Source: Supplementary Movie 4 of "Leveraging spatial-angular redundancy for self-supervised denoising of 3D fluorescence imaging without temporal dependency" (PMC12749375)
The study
The authors develop LF-denoising, a self-supervised neural network that removes photon noise from light field microscopy data using spatial and angular information instead of neighbouring time points. They test it in zebrafish, Drosophila and mice.

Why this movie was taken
It is the test on neural activity in mouse cortex. A head-fixed male Ai148D mouse (7-8 weeks) expressing the calcium indicator GCaMP6f (brighter when calcium rises) is imaged through a cranial window with an upright scanning light field microscope at 30 volumes per second. Short and long laser exposures alternate, giving near-simultaneous low-SNR and high-SNR (50-fold SNR) recordings. All recordings are 3D reconstructions. "Raw" is the low-SNR recording; "LF-denoising" is that recording after processing. The film opens on a boxed raw view; a later layout has Raw above and LF-denoising below, with 11 numbered neurons and their ΔF/F0 traces beside each image, plotted with the 50× SNR reference. The meaning of the image colours is not stated. Printed clock 0.0 to 329.1 s; that later layout is marked ×7.5 play speed. Scale bars 50 or 100 µm; trace bars 30 s and 2%.

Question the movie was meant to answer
How do the images and calcium traces of cortical neurons compare before and after processing, and how does each compare with the high-SNR reference?

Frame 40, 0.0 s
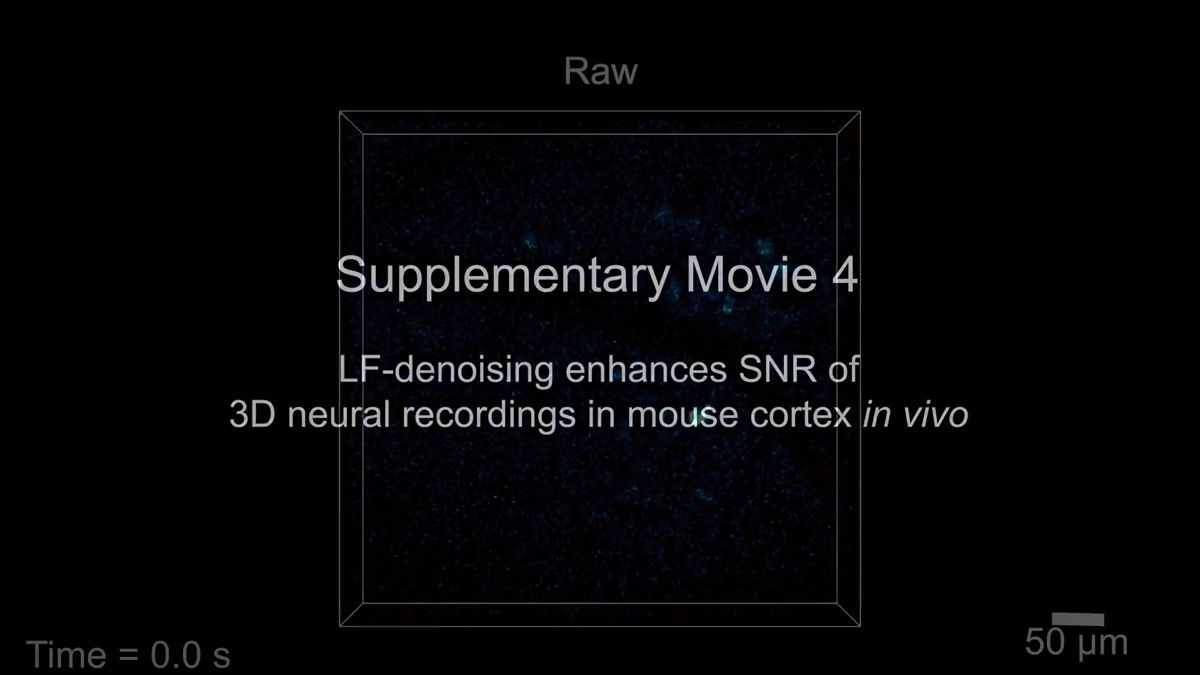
The system is a patch of cortex in a living, head-fixed mouse: neuronal cell bodies set in a mesh of dendrites and axons (neuropil) and fed by blood vessels. When a neuron fires, voltage-gated calcium channels open and calcium enters. GCaMP6f binds it and brightens, then dims as pumps and exchangers clear the calcium. In other cortical recordings this indicator rises within about a tenth of a second of spiking and decays over several tenths, so 30 volumes per second should follow the envelope of firing, though not every spike in a burst.

The experiment asks whether those transients can be recovered when short exposures yield few photons. Photon noise can mimic or bury changes of a few percent, so the near-simultaneous high-SNR recording serves as the reference.

At 0.0 s, in the raw volume, only a few compact, roughly soma-sized patches of GCaMP6f stand out, several grouped in one half of the field, among scattered specks that are probably mostly photon noise. These patches are probably neurons with raised calcium or strong indicator expression; one time point cannot separate the two. Most other cells are probably present but too dim to resolve, and the title fade darkens the view further, so a dark region cannot be read as silent.

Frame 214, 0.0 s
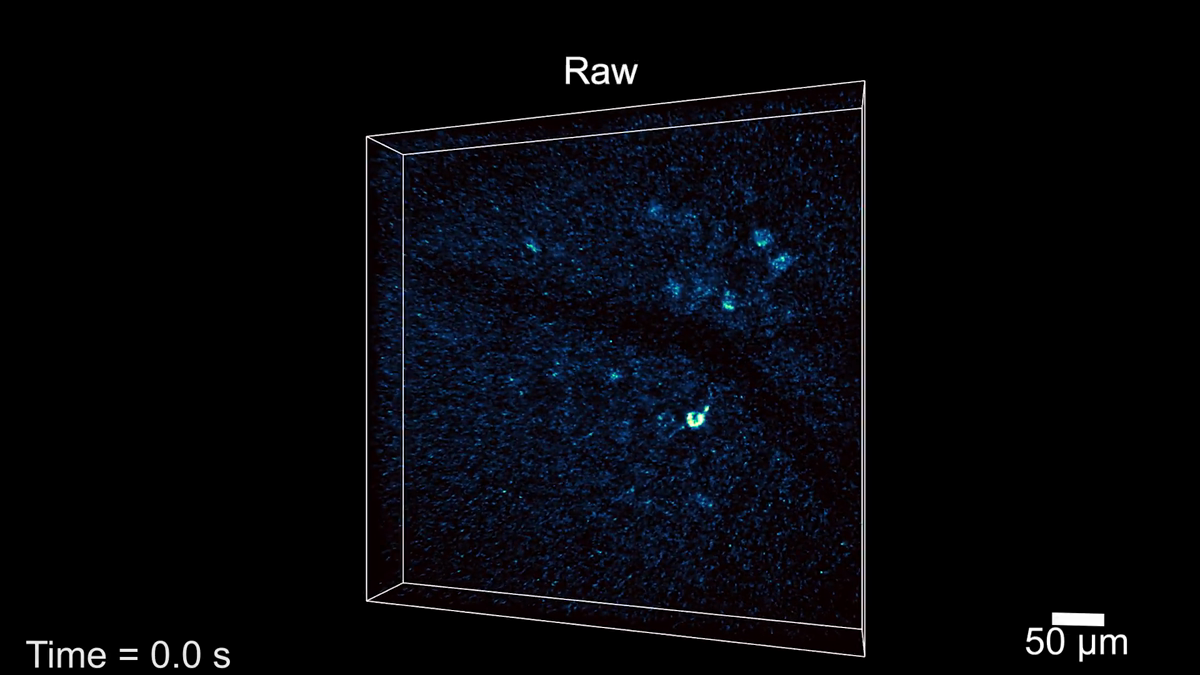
The neurons have not been followed through any time yet: the clock stays at 0.0 s while the volume turns and switches to its denoised version and back, so brightness differences here are not calcium transients. What emerges is the tissue's layout. The brightest neuron has a ring-shaped soma with a dark centre and a short process, probably a proximal dendrite. GCaMP6f is typically kept out of the nucleus, so the ring is probably cytoplasm around it; its brightness could still reflect either firing or strong expression.

A curved dark band separates this neuron from the cluster of bright somata. It persists in both versions, so it is probably a blood vessel, which lacks the indicator and whose haemoglobin absorbs light, shadowing tissue beneath.

With the speckle removed, faint soma-sized spots appear around the bright cell, supporting the earlier guess that dim neurons were buried in noise. The high-SNR reference is still needed to confirm them.

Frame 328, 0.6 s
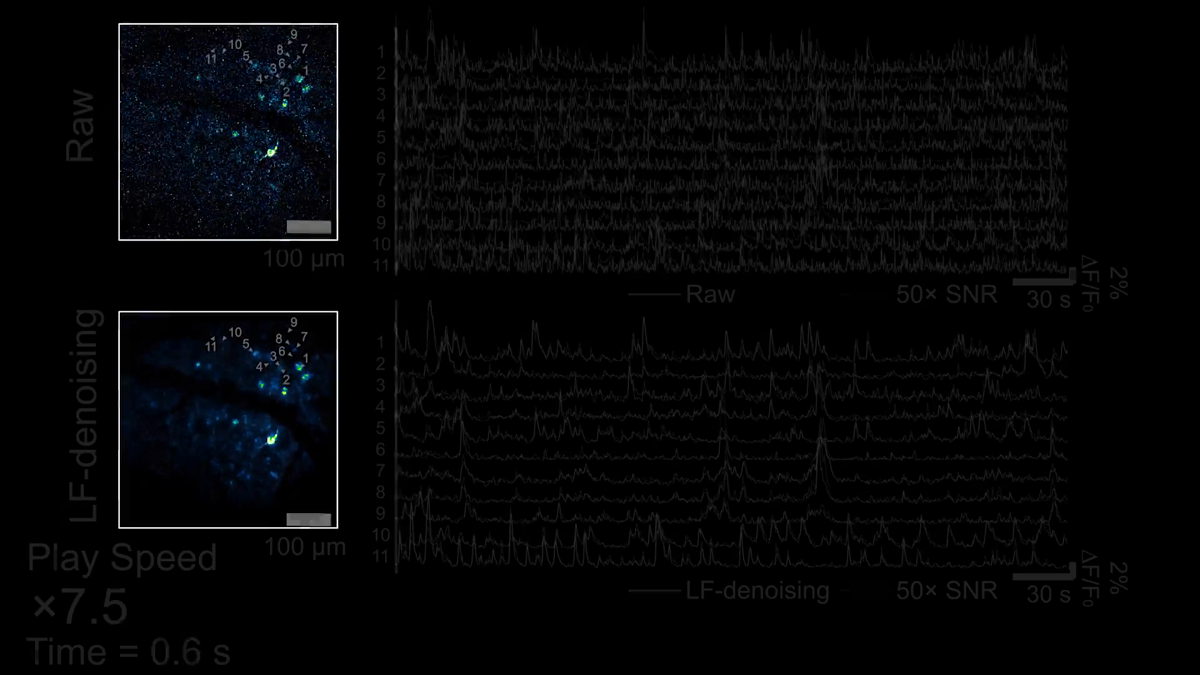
Within the first 0.6 s the neurons show no clear transient: the same somata stay bright on both sides of the vessel, and the changed rendering rules out comparing their brightness. The new information is the activity of 11 numbered neurons, all on the clustered side, so the brightest cell is not among them.

Their traces already span the whole recording. In the denoised version, neurons 1, 10 and 11 have frequent, separate peaks, while several cells, including neighbours 6 to 8, rise together near 33, 160 and 208 s. The last event lasts several seconds, longer than GCaMP6f's response to one spike, so it probably reflects sustained or repeated firing driven by shared input. Scattered fluorescence, neuropil signal or brain movement could also synchronise neighbours. In the raw traces most of these peaks sink into the fluctuations. The reference is still too faint here to confirm them.

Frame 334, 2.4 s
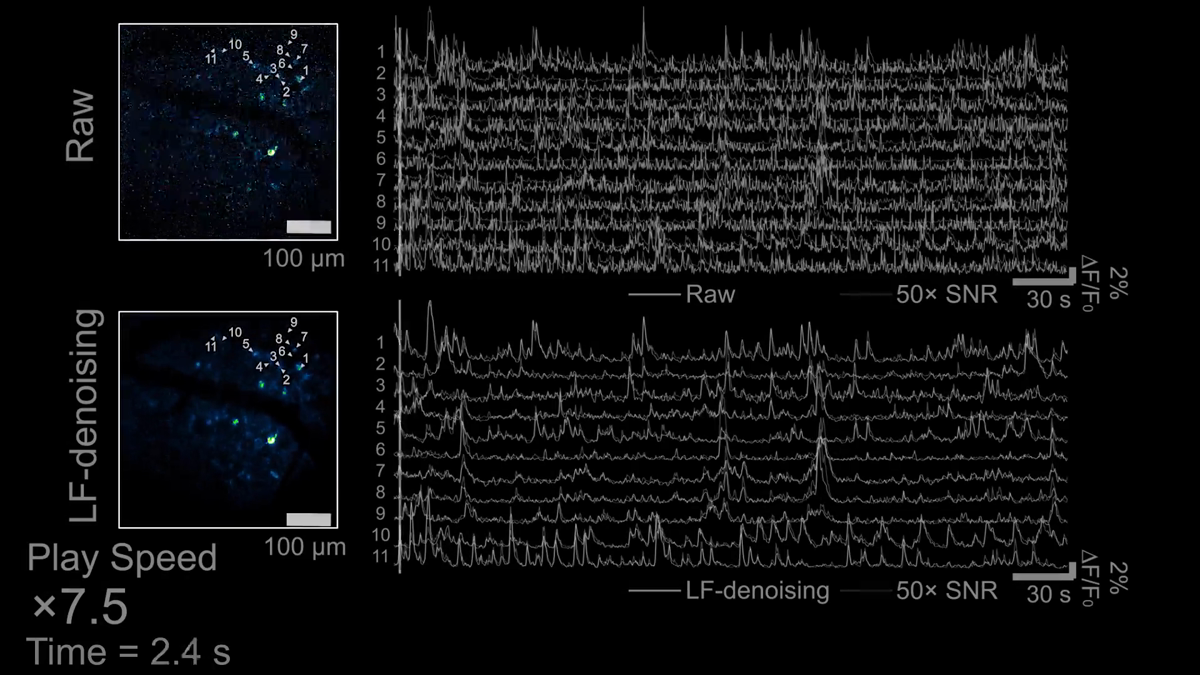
Neurons 1 and 2, and even more an unnumbered soma just below label 2, are probably returning toward resting calcium, as pumps and exchangers clear it and GCaMP6f releases it. Between 0.6 and 2.4 s the unnumbered soma loses over a third of its signal in both versions, while the soma below label 4 does not dim. The brightest cell across the vessel stays intense at its centre, but its bright area shrinks by about a quarter. The neuropil also dims while the layout fades in, so only the difference between cells suggests calcium, and the general darkening should not be read as the cortex falling silent.

The fainter high-SNR reference can now be made out. It shares the timing of the larger denoised peaks, including neuron 1's separate transients and the shared events near 160 and 208 s, so these are real fluorescence changes rather than denoising inventions. The reverse does not always hold. Brief reference transients of 1.5 to 2%, such as neuron 4 near 260 s and neuron 2 near 275 s, are almost missing after denoising, and neuron 8 reaches only about half the reference height near 170 s. Agreement also does not prove shared firing, since scattered light, neuropil or movement would affect both near-simultaneous recordings.

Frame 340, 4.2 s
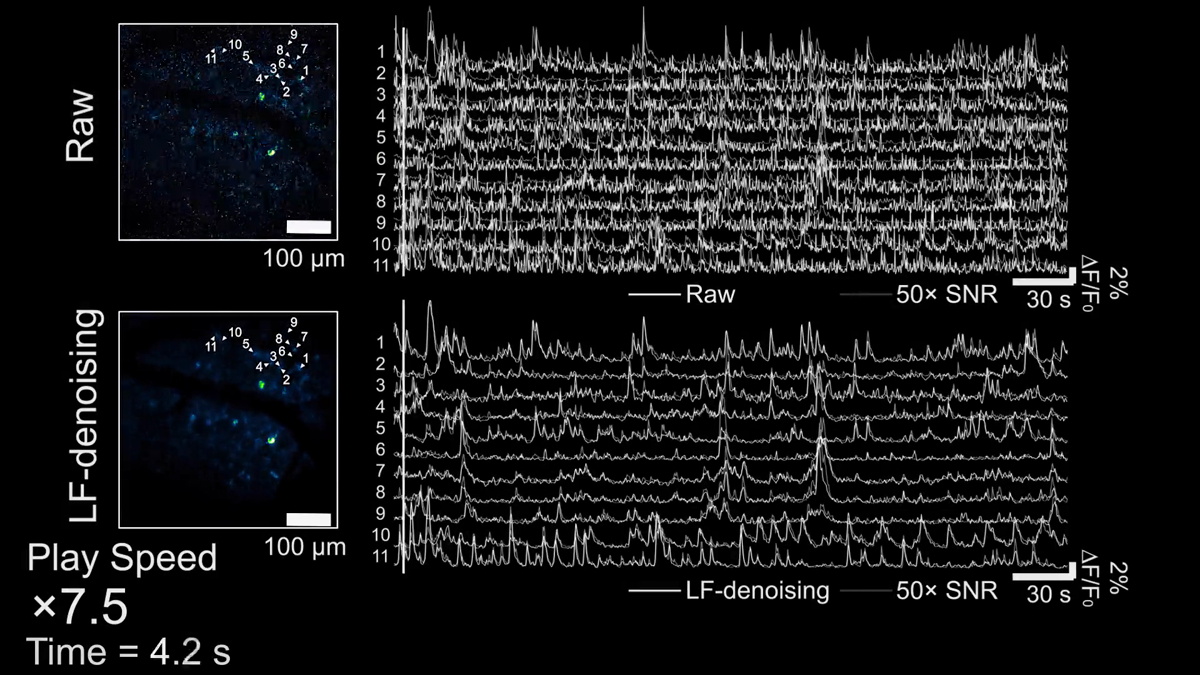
Neighbouring neurons are now changing in opposite directions. Neuron 4 rises at about 3 s, in its trace as well as the image, and the unnumbered soma below its label brightens slightly between 3.3 and 4.2 s, probably because a spike or short burst let calcium in through voltage-gated channels. Meanwhile the brightest cell across the vessel is fading: its bright area is down to about half of what it was at 0.6 s and its process is sinking from view. A smaller soma some 90 µm from it, toward the numbered side, has dimmed as well, as expected when firing slows and calcium is cleared. Neuron 1 stays low, consistent with a continued return to rest.

The fall of the brightest cell suggests that much of its early brightness was raised calcium rather than only strong expression. These changes appear in both versions, so denoising did not create them. A global display change or scattered light would shift the cells together, so the opposite directions favour cell-specific calcium changes, although a small focus shift could contribute.

The neuropil dims until about 3.3 s and then levels off, so the field-wide darkening was brief.

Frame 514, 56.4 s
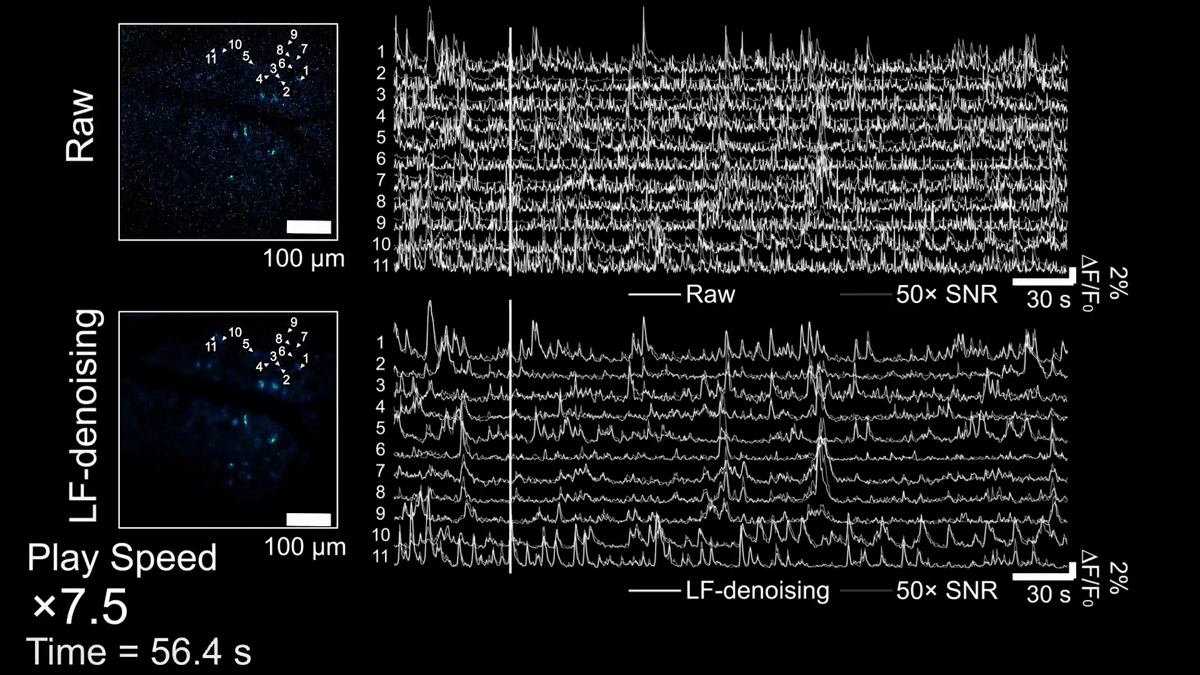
The cortical neurons pass through crowded activity, a field-wide surge and then a quieter spell. Neuron 1 gives its largest transient near 17 s and neuron 2 stays raised from about 22 to 28 s. By 21 s bright somata lie on both sides of the vessel, including a pair beside it below labels 4 and 2.

Near 33 s neurons 4 to 8 rise almost together and neuron 9 follows about 2 s later. Across the vessel several somata flare in the same second or two, among them a compact soma about 90 µm from the brightest cell, and the neuropil brightens as well. So many cells on both sides point to shared synaptic input or a change in arousal, but behaviour is not shown, and neuropil signal may inflate the synchrony. By 39 s most have faded, except an elongated soma deep on the far side that peaked near 35 s. Transients then thin out, although neuron 11 keeps firing in separate peaks.

The brightest cell does not join the surge. It fades to a low near 44 s, flares again near 47 s and is dim by 56 s, so it follows its own firing. This recovery and the changing set of active cells, with the vessel in place, argue against bleaching or movement as the main cause.

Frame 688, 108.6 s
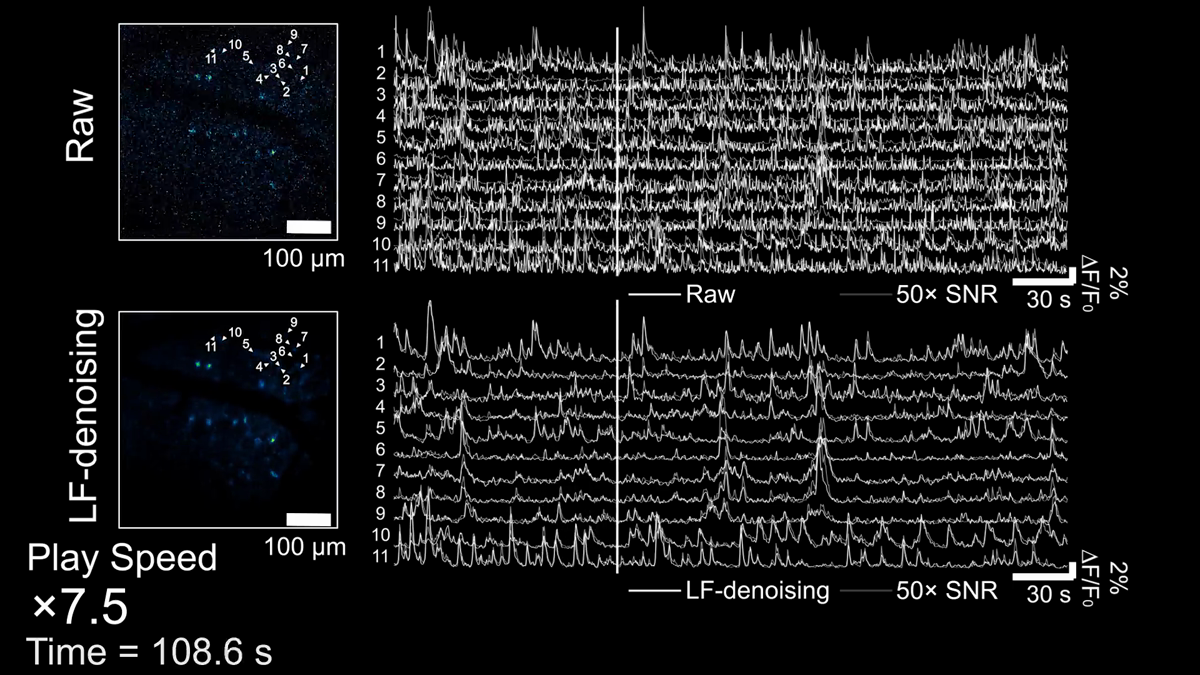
The cortical neurons stay in a sparse firing regime, punctuated by flares of single cells. The ring-shaped brightest cell across the vessel flares three times, near 59, 94 and 100 s, with its short process, and takes several seconds to fade each time. Neurons 1 and 5 peak close together near 68 to 69 s, and by about 73 s most somata are dim. Activity then returns in scattered cells, including neurons 10 and 11 near 88 s and the elongated soma on the far side. Near 100 s the small unnumbered soma just below label 2 brightens together with the ring-shaped cell.

By 108.6 s both have fallen back, while an adjacent pair below labels 10 and 11, active since about 101 to 104 s, is bright. The large flares probably reflect bursts that loaded soma and proximal dendrite with calcium; in other cortical neurons, spikes travelling back into dendrites open calcium channels there.

Traces 1 to 9 stay low around 100 s, so this is not a field-wide event, and the flares' presence in the raw volume rules out a denoising invention. The return of strong signal also further weakens bleaching as an explanation for earlier dimming.

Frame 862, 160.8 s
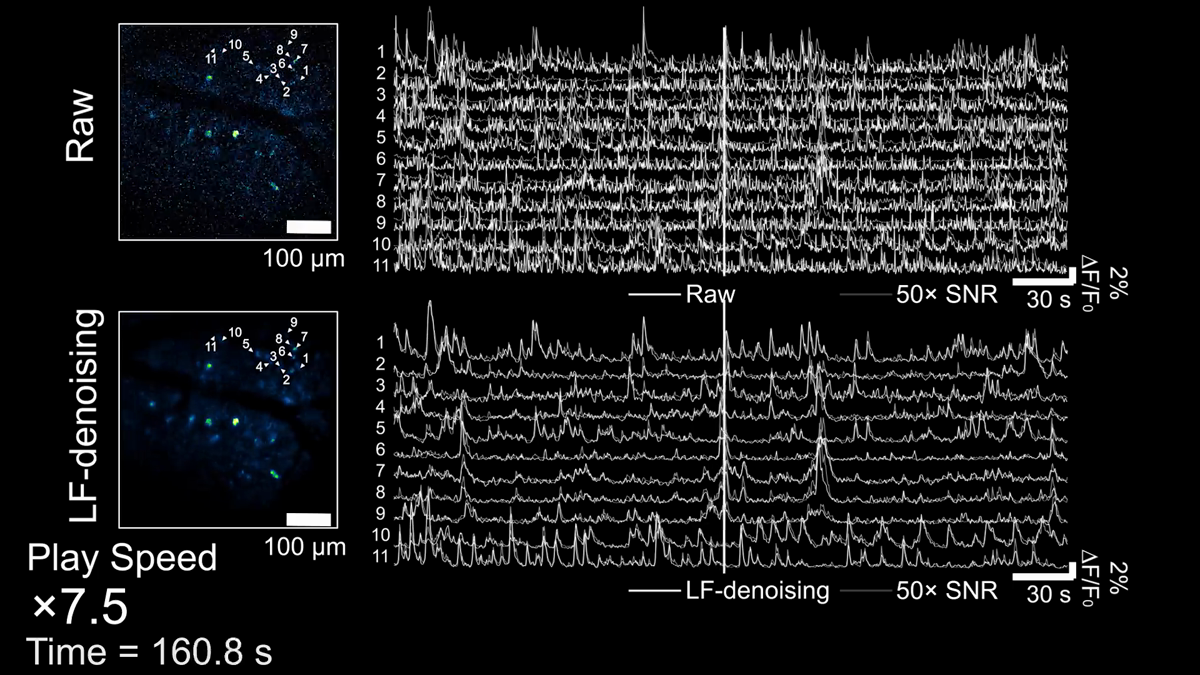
The cortical network goes from sparse firing into a shared surge of activity. Neuron 1 gives a large transient near 121 s, and near 128 s the ring-shaped cell across the vessel flares with its process while the adjacent neurons 10 and 11 fire together. The small soma below label 2 follows near 132 s, and otherwise most somata stay dim until about 144 s. A smaller wave then passes near 152 s: several somata across the vessel brighten, with modest rises in traces 3, 4, 7 and 8, and most fall back by 156 s.

By 160.8 s active cells lie on both sides and the neuropil has brightened too, leaving the indicator-free vessel in sharper contrast. Neurons 4 to 6 reach their peaks near 159 to 160 s, neurons 7 and 8 are still climbing, and neuron 9 had been raised since about 152 s. Neurons 10 and 11 show no comparable peak, and the ring-shaped cell stays dim. Shared synaptic input or an arousal change probably depolarises many cells, with calcium in axons and dendrites lifting the neuropil. This neuropil signal may inflate the apparent synchrony of somata.

Individual responses still differ: only one of the pair below labels 10 and 11 is strongly bright, so movement or scatter alone is unlikely. The neuropil's recovery also argues against bleaching as the main cause of its earlier dimming.

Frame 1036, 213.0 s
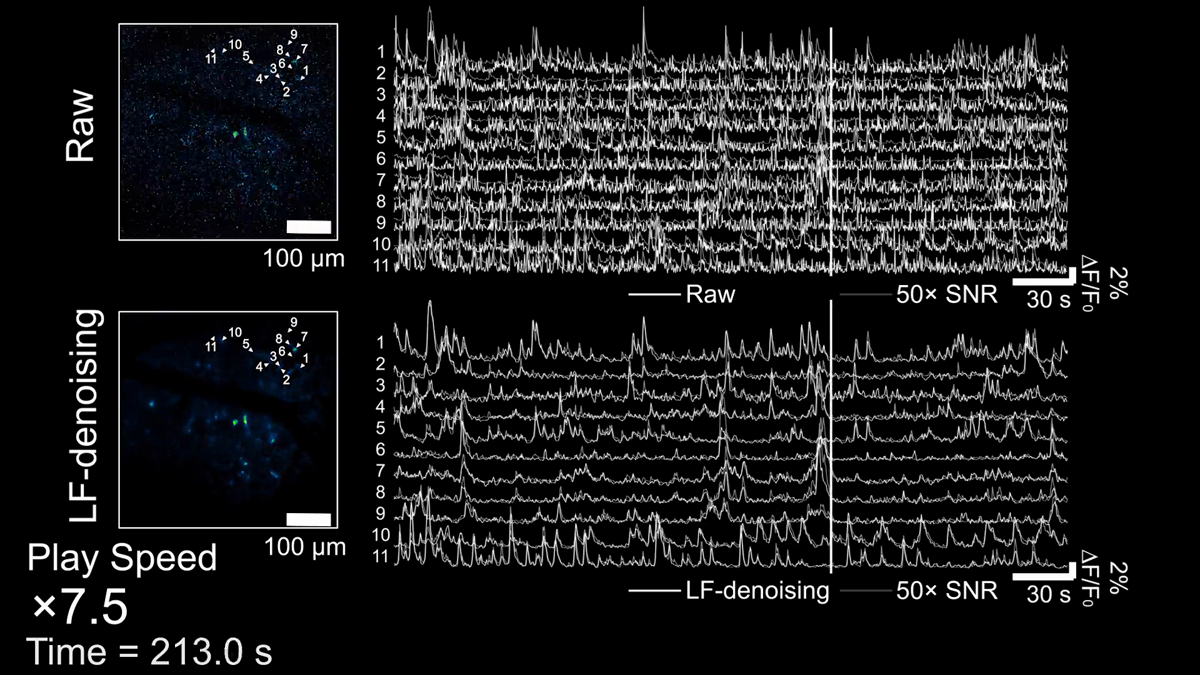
The cortical network relaxes from the shared surge, then goes through one isolated flare and a second, longer shared surge. A smaller shared rise near 170 s includes neurons 7, 8, 10 and 11 and somata across the vessel, and most signal has faded by about 178 s as calcium is cleared. Near 187 s the ring-shaped cell across the vessel lights up with two processes, a thick one toward the vessel and a thin one from the opposite pole, while traces 2 to 9 stay low. Both processes show in the raw volume. The cell needs about 6 s to fall halfway, so this was most likely another burst in a single cell.

Neurons 1 and 3 then peak at roughly 198 to 203 s, before neurons 4 and 6 to 8 rise together and peak near 207 to 208 s. The high-SNR reference shows the same surge, and for neurons 7 and 8 it is visible even in raw traces. Several somata across the vessel and the neuropil rise with it, while neurons 10 and 11 and the ring-shaped cell contribute little. Staggered onsets suggest recruitment through shared input rather than one movement artefact, though neighbouring signal may inflate the synchrony of 6 to 8.

Two adjacent somata across the vessel peak last, near 210 and 211 s, and outlast the numbered cells. At 213 s they are still bright, as the tail of the surge.

